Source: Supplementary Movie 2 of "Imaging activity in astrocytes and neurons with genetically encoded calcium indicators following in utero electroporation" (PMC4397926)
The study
The authors build piggyBac plasmids carrying GCaMP calcium sensors, put them into the brains of rat embryos (embryonic day 13.5–14.5) by in utero electroporation, and later image calcium in astrocytes and neurons in cultured or acute brain slices.

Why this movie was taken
It tests the sensor in hippocampal organotypic slice cultures, prepared from postnatal day 10 Sprague Dawley rats and imaged about 1 week later by two-photon microscopy in oxygenated artificial cerebrospinal fluid, with no stimulus described. Green is Lck-GCaMP6f, a calcium sensor targeted to the plasma membrane (brighter when calcium rises), driven by the ubiquitous CAG promoter. The caption describes the labelled cells as astrocytes; transfected neurons can also carry the sensor. Single panel; the printed clock runs from 0 to 178 s over 90 frames, about 2 s per frame. Scale bar 50 µm.

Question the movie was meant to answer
Does calcium change over time in the labelled cells of an unstimulated slice culture, in which parts of the cells, and how does any activity in different cells and regions relate in time? What do the shape and arrangement of the astrocytes look like?

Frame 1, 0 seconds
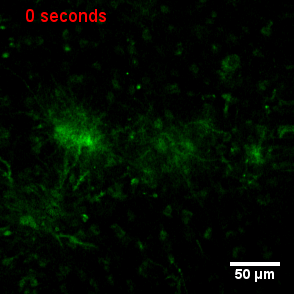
Astrocytes in this hippocampal slice culture fill the space between neurons with finely branched processes, which in other work sense transmitters, clear glutamate and potassium, and touch synapses and blood vessels. They do not fire action potentials; their signalling shows up largely as calcium rises, fed by IP3-triggered release from internal stores and by entry across the membrane, either confined to small process regions or spreading through the cell and sometimes to gap-junction-coupled neighbours. Lck anchors GCaMP6f to the plasma membrane, so it favours the thin, membrane-rich processes where much of this activity occurs. With no stimulus described, the movie asks whether such signals arise spontaneously.

At the start, one astrocyte territory dominates: a dense, spongy haze roughly 50–60 µm across, its finest branches too thin to resolve, with a few thicker processes running out toward a dimmer, feathery territory. A broad faint arbor and a smaller compact one lie on its other side, so labelled astrocytes are sparse and their domains can be told apart. A ring-like profile about 20 µm wide may be a cell body outlined at its membrane, possibly a neuron's. The bright territory could hold raised calcium or simply more sensor; one frame cannot separate these, so this is only a provisional baseline.

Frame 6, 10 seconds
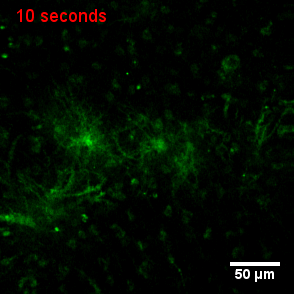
The astrocytes are spontaneously active: calcium rises in one branch region after another, each event lasting roughly 2 to 6 s. The dominant territory resolves into two bright centres, probably two adjoining astrocytes. One peaks at 2–4 s and then fades while the other persists, so part of its initial brightness was raised calcium, not just more sensor. The compact arbor seen at the start vanishes by 2 s, so it too was probably caught mid-event.

In the central arbor, a fan of branches and a central hub light at 2–4 s and a thin process at 4–6 s. An adjacent domain lights first at its upper edge at 4 s, then through its lower body at about 8 s; the hub brightens again at 10 s. The feathery territory activates in a zone along its lower edge at 4 s, in thicker processes at 6–8 s, and in another branch at 10 s. The ring-like profile stays steady, arguing against focus drift.

Such compartmental events suggest local store release or membrane calcium entry. The staggered timing shows no single wave crossing the field, though local spread between neighbours remains possible.

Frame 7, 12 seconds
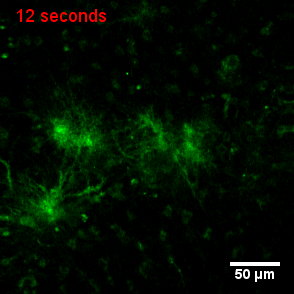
Calcium activity moves from branches into the core of the feathery astrocyte. Its thick side process, bright at 10 s, has largely faded, while the hub where its branches converge flares and processes toward the dominant pair sharpen. The hub lies roughly 20 µm from the faded process, so inward spread would need about 10 µm/s, plausible for regenerative store release in astrocytes, but 2 s sampling cannot exclude two separate events.

In the dominant pair, the dimmer centre surges again beside its persistently bright neighbour, so the same region can fire repeatedly within about 10 s. In the central arbor the hub dims as an elongated branch above it lights; the adjacent domain reshapes its active zone and reveals a thin process about 50 µm long. A faint distant arbor also appears.

Several cells rise together, hinting at coordination or chance overlap. Processes on the far side fade meanwhile, and the ring-like profile stays steady, which argues against a field-wide wave or focus shift.

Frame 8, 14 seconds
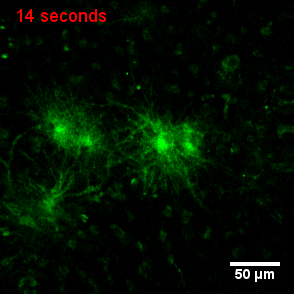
The central astrocyte switches from branch-by-branch activity to a calcium rise across most of the cell. The elongated branch active at 12 s led into the hub, which now flares, probably at the soma, while fine processes light up to 50–65 µm away in several directions. The branch-first order fits local signals converging until regenerative, probably IP3-driven, store release engages the whole cell. Spread from the hub alone would need at least about 25–30 µm/s, so near-simultaneous activation of many branches is also plausible.

The adjoining domain brightens with it, its core about 28 µm away. Gap-junction coupling or a shared input could explain this, but both were already active at 12 s, so no direction can be assigned.

Meanwhile, the feathery astrocyte's hub dims sharply while its branches remain visible, and the dominant pair's centres stay bright. These opposing changes show cells following separate time courses, even as the central neighbours rise together.

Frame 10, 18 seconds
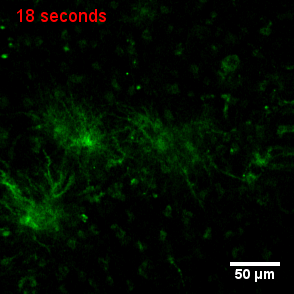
The central astrocyte ends its whole-cell calcium rise while activity moves outward. The adjoining domain collapses by 16 s as the hub stays bright, and the hub fades by 18 s. Neighbours that rose together thus recover separately, probably as SERCA and plasma-membrane pumps clear calcium faster than it is supplied.

As that domain falls, long processes on its side stand out at 16 s. One is already active at its tip by then, about 95 µm from the hub and 70 µm from the domain's core, and two compact patches beside that tip are bright at 18 s. Spread from the hub would have needed about 45 µm/s, so this process more likely activated along its length with the cell than carried a slow wave outward; the patches could be its endings or another cell's branches.

The feathery territory loses its hub signal by 16 s, then a second centre about 23 µm away flares at 18 s with a thick process beside it, so this territory may hold two cells. In the dominant pair, the outer centre fades while the inner one stays bright, again favouring local rather than field-wide control.

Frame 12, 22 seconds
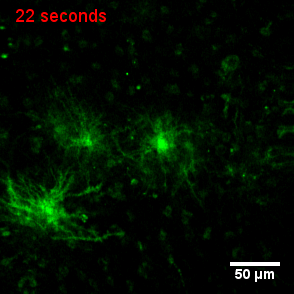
The feathery astrocyte goes from local activity to a calcium rise across nearly its whole visible arbor. At 20 s activity occupies a band from its thick side process into the hub, while several upper branches go quiet. By 22 s the hub is bright and processes radiate from it in many directions, one tip about 80 µm away. Spread from the hub would need about 40 µm/s, and an outer stretch of that long process was already faintly active at 20 s. Many branches firing together, converging on regenerative store release, therefore seems likelier than a hub-born wave. This single radial arbor weakens my suggestion of two cells here.

The central astrocyte's hub fires again at 22 s, 6–8 s after its last flare, preceded at 20 s by a sharpened branch leading into it. Its neighbour's core rises little this time, so any coupling is not obligatory. The distant patches fade by 20 s as the process linking them to that neighbour fills in nearer its core, weakening the outward-spread reading.

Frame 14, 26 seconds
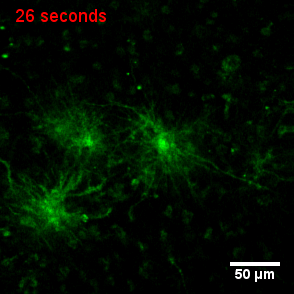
The central astrocyte now sends calcium from its core out to its periphery. At 22 s its hub leads; by 24 s processes light in all directions, roughly 55–75 µm out. By 26 s the hub has dimmed while one process is active about 115 µm away and another about 90 µm away on the opposite side. That front moves at roughly 20–25 µm/s, consistent with regenerative store release passed along the branches, probably by calcium-sensitised IP3 receptors. So hub-first spread occurs alongside the earlier branch-first pattern. The arbor now radiates through what I called an adjoining domain, so that may be part of this cell rather than a coupled neighbour.

A compact arbor near the longest process's tip lights at 26 s, but streaks beside it were already active at 24 s, so transmission is unproven.

The feathery astrocyte stays bright at 24 s, then its hub fades. One long process goes quiet as a different one brightens, and an outer stretch of a third outlasts its inner part. Branches thus keep their own timing after a whole-cell rise.

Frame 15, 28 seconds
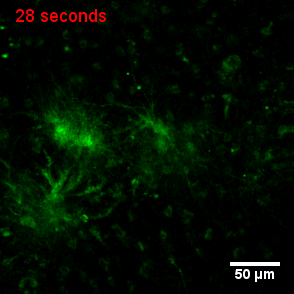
The central astrocyte shuts down its whole-cell calcium rise almost everywhere at once. Within 2 s its hub dims, and the long process that was active about 115 µm out loses its signal, as does most of the compact arbor near its tip. The rise travelled outward, but recovery looks nearly simultaneous, as expected if pumps and exchangers clear calcium locally along every branch. One bundle beside the hub stays bright and now outshines it, so its supply probably lasts longer or restarts.

In the dominant pair, the outer centre flares again while the inner one, about 30 µm away, stays bright, and the haze around both strengthens. The opposite changes in these neighbouring territories, with the ring-like profile steady, again argue against a shared drive or focus shift.

The feathery astrocyte's lower core keeps fading, but a fork of branches sharpens from its upper edge, reaching roughly 40 µm toward the dominant pair. Local branch activity thus outlasts or follows its whole-cell event; transmission to the pair is unproven.

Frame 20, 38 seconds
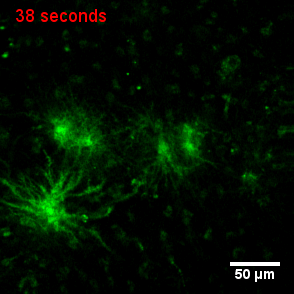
The astrocytes pass through a lull, then several raise calcium almost together. By 34 s the feathery cell is nearly quiet and the outer centre of the dominant pair has dimmed, while the inner centre stays bright. At 38 s the feathery hub, the outer centre, both central cores and the distant compact arbor brighten within one 2 s step. This is the strongest synchrony so far and qualifies my case against shared drive: a neuronal burst or common transmitter could act on cells with different readiness, though chance remains possible.

The feathery cell repeats its branch-first pattern. A small spot about 10 µm from its hub flares at 32 s and fades without recruiting the hub; upper and side branches reactivate at 36 s, and then the hub and nearly the whole arbor flare, about 16 s after the last whole-cell rise, long enough for stores and IP3 receptors to recover.

A process runs from the central territory to the compact arbor at 32–34 s, and that arbor brightens with it at 32 s, then fades. It flares again at 38 s with the link dark. So the link and arbor can be active together, perhaps as one branch and its endings, but the arbor does not need the link. Two separate central cores, 26 µm apart, again favour two astrocytes over my one-cell reading.

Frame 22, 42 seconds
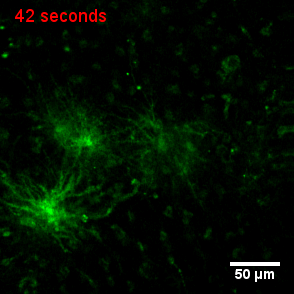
The astrocytes that raised calcium together now recover separately, so shared timing at onset did not impose a shared duration. By 40 s the outer centre of the dominant pair, both central cores and the distant compact arbor have dropped sharply, while the feathery astrocyte keeps its hub and most branches bright through 42 s. Its store release or calcium entry probably outlasts its neighbours', or its clearance is slower.

As the central cores fade, fine processes stand out around them, some about 45 µm away on the upper side and one about 60 µm below. This repeats the core-to-periphery shift seen at 22–26 s.

Within the feathery cell, a patch about 30 µm from the hub flares at 40 s and has largely faded by 42 s, a local event on top of the whole-cell rise. A long process on this cell's flank, running nearly 70 µm toward the central territory, switched on with the flare at 38 s and stays active. A process reaching toward the dominant pair also strengthens briefly at 40 s, yet the inner centre there shows no clear new flare, so proximity alone did not visibly transfer activity.

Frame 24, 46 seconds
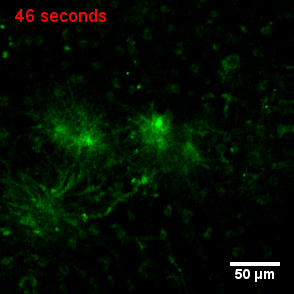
The central astrocyte starts a new calcium rise as the feathery one shuts down. The feathery hub drops sharply by 44 s, about 6 s after its flare began, while the forked branches facing the dominant pair fade more slowly, so recovery here is staggered rather than simultaneous.

By 46 s a compact spot flares about 20 µm above the nearer central core, in a haze of fine branches. The core itself changes much less, suggesting a local, probably store-driven event near the branches that led the 12–14 s rise. The long fine processes had been receding since 42 s, so the active zone contracts toward the cell's interior before any new outward spread.

The long flank process beside the feathery cell, active since 38 s, gains a bright swelling at its far end at 44 s and keeps its signal along its length at 46 s. It thus outlasts the flare it started with, so its clearance is slower or it belongs to another cell or a neurite. That end lies nearly 60 µm from the central flare, with no clear active path between them, so the order alone does not show transmission. The dominant pair's inner centre stays bright, independent of both neighbours.

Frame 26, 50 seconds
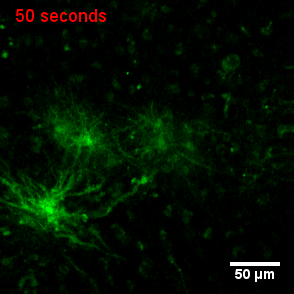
The feathery astrocyte reignites from near silence: by 48 s its hub and the branches facing the dominant pair are bright, and by 50 s calcium is raised through most of its arbor, with lower processes reaching about 90 µm from the hub. Part of one lower process was already faintly active at 48 s, so a pure hub-to-tip wave again seems unlikely. The patch that flared at 40 s, about 30 µm from the hub, also fires again at 48 s. Only about 10 s separates this flare from the last, so the cell can recover faster than the earlier 16 s gap suggested.

At 48 s an active path links this hub to the dominant pair's inner centre, yet that centre barely changes, so contact alone is not enough to recruit it.

The central cell's local flare spreads about 20 µm into the nearer core by 48 s, then collapses by 50 s as fine processes 45–65 µm out sharpen, a third core-to-periphery shift. The swollen flank process barely changes during this flare. It switched on with the previous one at 38 s, so it may be a slowly clearing branch of this cell or part of another cell.

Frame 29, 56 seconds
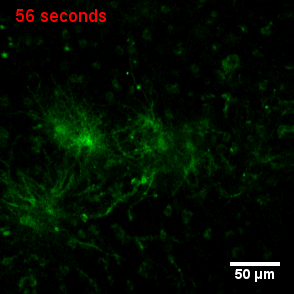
The feathery astrocyte completes and then ends its whole-cell calcium rise, with branches joining and leaving on their own schedules. At 52 s, while the hub is still bright, an upper branch becomes active out to about 60 µm, and the patch that flared at 40 and 48 s, roughly 30 µm from the hub, fires again. This spot therefore seems to be a recurring hot spot, perhaps a local cluster of release sites, though its rounded outline could be a separate structure. The hub falls at 54 s and is nearly silent by 56 s, about 8 s after onset, while the branches facing the dominant pair fade last, as before.

A region just below the farther central core rises at 52 s and fades as surrounding processes light: one about 40 µm away at 54 s, others out to about 65 µm by 56 s. That order fits outward spread, though continuity between them is not resolved.

The swollen flank process outlasts the feathery flare, and its far end lights a fork at 54 s, then a descending branch. A second process, below the central territory, also switches on at 52 s and remains active. The flank process has held its signal since 38 s, far longer than the few seconds of the bushy arbors, which favours another cell or a neurite without proving it.

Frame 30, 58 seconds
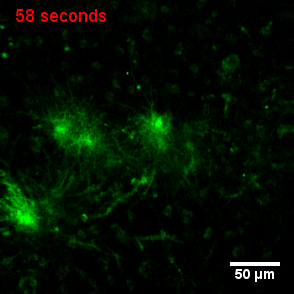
A second calcium source in the feathery territory fires on its own: a rounded patch, apparently including the recurring hot spot of 40, 48 and 52 s, erupts and drives its own fan of branches about 50 µm outward. The established hub, about 30 µm away, stays quiet and its forked branches keep fading. The active zone ends sharply between them, so I now favour two adjoining astrocytes here, reviving the 18 s suggestion; a strongly compartmentalised single cell remains possible.

The central spot that flared at 46 s fires again after 12 s, with a tight halo of fine branches, while surrounding longer processes recede, so activity again contracts inward. In the dominant pair, the outer centre brightens as the inner one dims modestly.

These rises share one 2 s step, as at 38 s. Travel from the feathery patch to the central spot, about 160 µm, would need roughly 80 µm/s, faster than typical astrocyte waves, so shared input or chance fits better.

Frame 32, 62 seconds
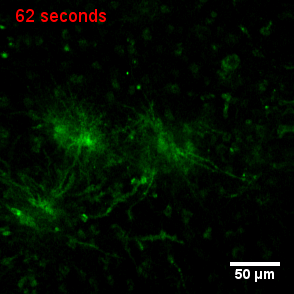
The second feathery source ends its burst abruptly: its patch and fan of branches collapse by 60 s, after at most about 4 s. The neighbouring hub's flares lasted 6–8 s, so release here is probably briefer or clearance faster. By 62 s that hub and its forked branches begin to brighten again, while only a small elongated spot relights within the spent patch. This alternation supports two separately timed units, whether two cells or compartments of one.

The central spot outlasts the patch it rose with. At 60 s it still shines within a sharper halo of fine branches; by 62 s it is dark, while activity occupies the nearer core, the adjoining domain and a pair of thin processes reaching toward the compact arbor. Their tip lies about 100 µm from the spot, so a wave would need roughly 50 µm/s; simultaneous activation of these processes is likelier than spread from the spot alone.

The dominant pair's outer centre dims while its inner one persists.

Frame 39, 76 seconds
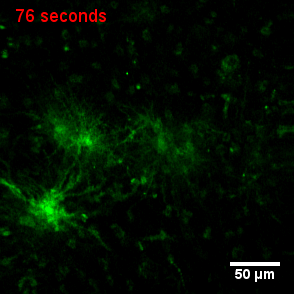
The feathery territory again alternates between its calcium sources. The hub's brightening at 62 s proves abortive, largely gone by 64 s. A thick side process lights at 66 s, and a rounded patch about 25 µm across erupts at 68 s with the hub quiet, then is spent by 70 s. Its centre lies nearly 20 µm from the 58 s burst, at a site overlapping the 4 s event, so this region holds more than one release site. A small spot about 10 µm from the hub fires at 74 s, and by 76 s the hub flares with branches out to about 70 µm while the patch stays dim, as if a local release site had tipped the cell into regenerative store release. The same spot flared at 32 s without recruiting the hub at once, so it is not sufficient alone. The side process is active around both events, so two compartments of one cell regain ground over two astrocytes.

The central astrocyte's nearer core flares with the patch at 68 s, its branches reaching about 100 µm within one step, and both recover by 70 s. The 58 s pairing involved different sites in the same two territories, modestly favouring shared input, yet the hub's later flare has no central partner. The swollen flank process fades by 72 s, then its far end relights at 74 s. The dominant pair's inner centre stays bright throughout.

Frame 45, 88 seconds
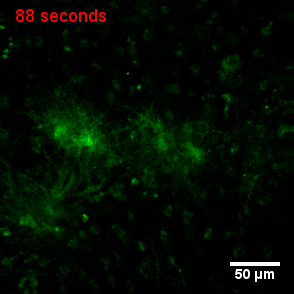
The feathery astrocyte completes a brief whole-cell calcium rise, then recovers without reigniting. At 78 s its hub is still bright and more branches have joined, though the thick side process that led is already weakening. By 80 s the hub has collapsed, while the forked branches facing the dominant pair and an arc-shaped process about 40–60 µm out remain visible. The flare lasted at most about 6 s, shorter than some earlier ones, so duration varies within one cell and is weak evidence for different clearance in hub and patch.

What follows looks subthreshold. The fork's base glows at 82 s; at 86 s the patch and a roughly 40 µm process along the arbor's lower edge light with only a modest hub rise, and all fade by 88 s. Partly refilled stores or recovering IP3 receptors could explain the failure to engage the whole cell.

The swollen end of the flank process falls silent by 80 s, having held its signal almost continuously since 44 s, and the process below the central territory goes dark by 86 s after about 30 s. Such plateaus contrast with the 2–8 s events of the bushy arbors and could mark neurites or slow calcium entry. At 88 s the farther central core and, weakly, the dominant pair's outer centre, nearly 140 µm apart, brighten in the same step, again fitting shared input or chance better than a wave.

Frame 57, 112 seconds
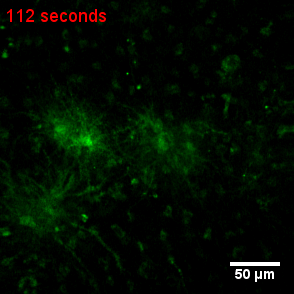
The feathery astrocyte drops into branch-by-branch signalling, with no whole-cell calcium rise since the flare that ended at 80 s. At 96 s its hub brightens modestly with a side process and a lower process. At 100 s one tine of the fork lights along roughly 30 µm, reaching toward the dominant pair, as two lower processes activate. At 102 s a stretch beside the rounded patch flares strongly with a process along the arbor's lower edge, and is spent by 104 s, when the neighbouring tine lights down to their shared base; the hub stays dim. Some 15% of the arbor is active at 102 s, about as much as just before the 38, 48 and 76 s flares, so the extent of branch activity alone does not explain the failure. In mouse cortex, surges follow once about 23% of an arbor is active [PMC11649242]; growth between frames, or a patch belonging to another cell, could reconcile the two.

The nearer central core and its lower branches flare at 98 s for one step, as a distal process and the compact arbor light with them. The outer centre of the dominant pair brightens at 90 s and flares at 96 s without its inner neighbour following.

At 104 s the far end of the swollen flank process relights briefly, and at 106–108 s a thick process activates at the feathery arbor's far edge. By 112 s mainly a lower process remains active, its tip about 85 µm from the hub.

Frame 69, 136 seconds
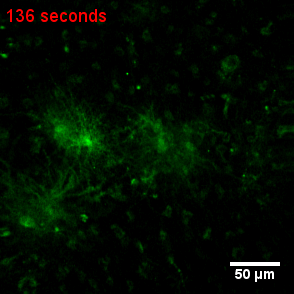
The astrocytes stay in sparse, local calcium signalling, interrupted by one large burst. At 130 s the rounded feathery patch erupts across roughly 35 µm with short branches, at the site of the 68 s event, and is spent by 132 s. The hub about 25 µm away stays flat, which again favours a second cell or a strongly isolated compartment. At 114 s the same patch and the central spot, 160 µm apart, had flared together in one step, a weaker echo of 58 s.

At 120 s a stretch of about 20 µm at the fork's base flares, with a short lower process lit too, and both fade by 124 s. Even release or entry this close to the hub fails to recruit it. In the central territory, a process of about 40 µm toward the dominant pair lights at 116 s with branches below the nearer core, without a matching flare in the cores. A compact arbor on its far side lights at 132 s. By 136 s a small process about 40 µm from the nearer core and, modestly, the rounded patch are active.

Meanwhile the resting signal has climbed about 1.7-fold in the feathery hub and 1.6-fold in the pair's outer centre since the first half-minute, while the ring-like profile is unchanged. Bleaching or focus drift would not do this, so resting calcium has probably risen. In hippocampal slices, higher resting calcium goes with smaller store-dependent transients [PMC7068654], so this may help explain the loss of large rises.

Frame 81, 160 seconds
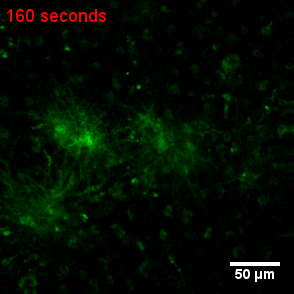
The farther central core produces two brief calcium flickers that stay within its own domain. It brightens at 140 s, is back near rest at 142 s, and flares again at 144 s with a short fan of branches. By 148 s a haze of fine branches about 20 µm away strengthens, and all is quiet by 152 s. This is a small core-to-branch shift, and the nearer core does not follow, again favouring two separate central astrocytes.

A process beyond the central arbors lights at one stretch at 150 s and along about 65 µm at 152 s. By 156 s mainly its outer stretch remains, so clearance is uneven, or calcium moves along it. No active path links it to that core, so it could belong to another cell, possibly a neuron.

The feathery astrocyte activates short lower processes at 146 and 152–156 s while its rounded patch dims, still without whole-cell recruitment. The compact arbor on the far side of the central territory lights at 158 s and is already fading by 160 s, when a thin process of roughly 25 µm lights between the feathery cell and the dominant pair. Local signalling thus persists even though the larger events have stopped.

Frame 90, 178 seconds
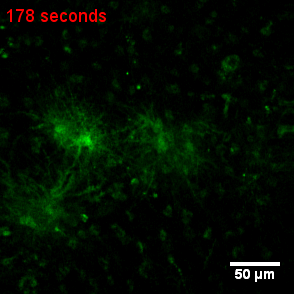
The astrocytes end the movie in local calcium signalling, with the feathery cell showing no whole-cell rise since 80 s. The thin process active between it and the dominant pair at 160 s is silent by 164 s. At 164 s the edge of the farther central core and the compact arbor beyond it flicker together, about 55 µm apart; the core's edge is quiet by 166 s, while the compact arbor stays faintly active to about 172 s. A spot on the feathery arbor's lower edge flares at 168 s, is dim by 172 s, then a process of about 10 µm lights beside it at 176 s as the rounded patch brightens slightly; the hub does not follow.

At 178 s a process of roughly 25–30 µm lights between the inner centre of the dominant pair and the feathery fork. This resembles the 48 s link, but here the feathery hub is quiet, so the rise more likely belongs to the inner cell. Contact and transmission remain unproven. Overall, unstimulated astrocytes moved from repeated whole-cell rises to isolated branch and patch events while their resting signal climbed, perhaps because shared input or IP3 production waned, or because resting calcium rose.

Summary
Astrocytes in this slice culture tile the space between neurons with bushy, finely branched arbors and signal through calcium, probably released from IP3-sensitive stores and entering across the membrane. Lck-GCaMP6f showed these signals arising without a described stimulus. Small branch regions lit first, typically for 2-6 s (0-12 s). Calcium then rose across much of the central astrocyte at 14 s and 22-24 s, and across the feathery astrocyte at 22, 38, 48-50 and 76-78 s. Branches often led and the hub followed, as if local signals summed until release became regenerative. In the central territory, activity sometimes then moved from core to processes (22-26 s, roughly 20-25 µm/s), though the long process was already lit to its tip at 16 s, within about 2 s of the core. Cells that rose together at 38 s recovered separately. After 80 s the feathery cell had no further whole-cell rise: flares had engaged about 70-80% of its arbor, later events at most about 17%. Local bursts continued, including a nearer central core at 98 s and a feathery patch at 102 and 130 s.

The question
Clearly for whether and where: calcium changes spontaneously in single processes, cores and nearly whole arbors (compare 0, 22, 46, 76, 130 and 178 s). Partly for timing: most regions follow their own schedule, and no field-wide wave appears, but at 38 s five of seven tracked sites began to rise in one step. Independently shifting each site's timing matched that in only about 2% of trials, so shared drive is likelier than chance. Two-second sampling, one plane and no neuronal readout leave coupling and shared input unresolved. The astrocytes have dense, spongy arbors of fine branches around cores, with processes reaching about 60-90 µm and occasionally over 100 µm, in sparse, partly adjoining territories (22, 26, 76 s). The companion movie of acute adult cortex shows smaller events and compact arbors without such long processes, so culture, age or brain region may shape both. Some cell boundaries, and whether every process is astrocytic, remain uncertain.

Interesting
1. Branches of the feathery astrocyte were often active before its hub flared (20, 36, 74 s), yet similar amounts of activity at 86, 102 and 130 s failed to recruit it. In mouse cortex a surge follows once about 23% of an arbor is active and needs IP3R2 [PMC11649242]; here roughly 15% preceded both success and failure, so the cell's readiness, or which branches fire, probably matters too. Moderately sure; faster imaging, local IP3 uncaging and IP3R2 knockout would test it.

2. A rounded profile about 25 µm from the feathery hub, still visible at 178 s, has two recurrent firing sites nearly 30 µm apart: one at 40, 48, 52 and 58 s, the other at 4, 68, 102, 114 and 130 s, often with the hub quiet. It could be a second soma with its own arbor or isolated release sites. Identity is uncertain; a z-stack with a nuclear stain and single-cell dye filling would decide.

3. As large rises stopped, resting signal climbed about 1.7-fold in the feathery hub and 1.6-fold in the outer centre of the dominant pair, while the static ring-like profile held steady. This argues against bleaching and suggests rising resting calcium, which in hippocampal slices goes with smaller store-dependent transients [PMC7068654]. Waning neuronal input, or a response to handling or laser exposure, could also contribute. Low confidence from one movie; calibrated resting calcium, varied laser power and tetrodotoxin with neuronal imaging would help.

4. Two processes near the feathery and central territories held their signal for about 30-40 s (38-78 and 52-84 s), unlike the 2-8 s astrocyte events. They may be neurites or slowly clearing branches; a neuronal marker would tell.

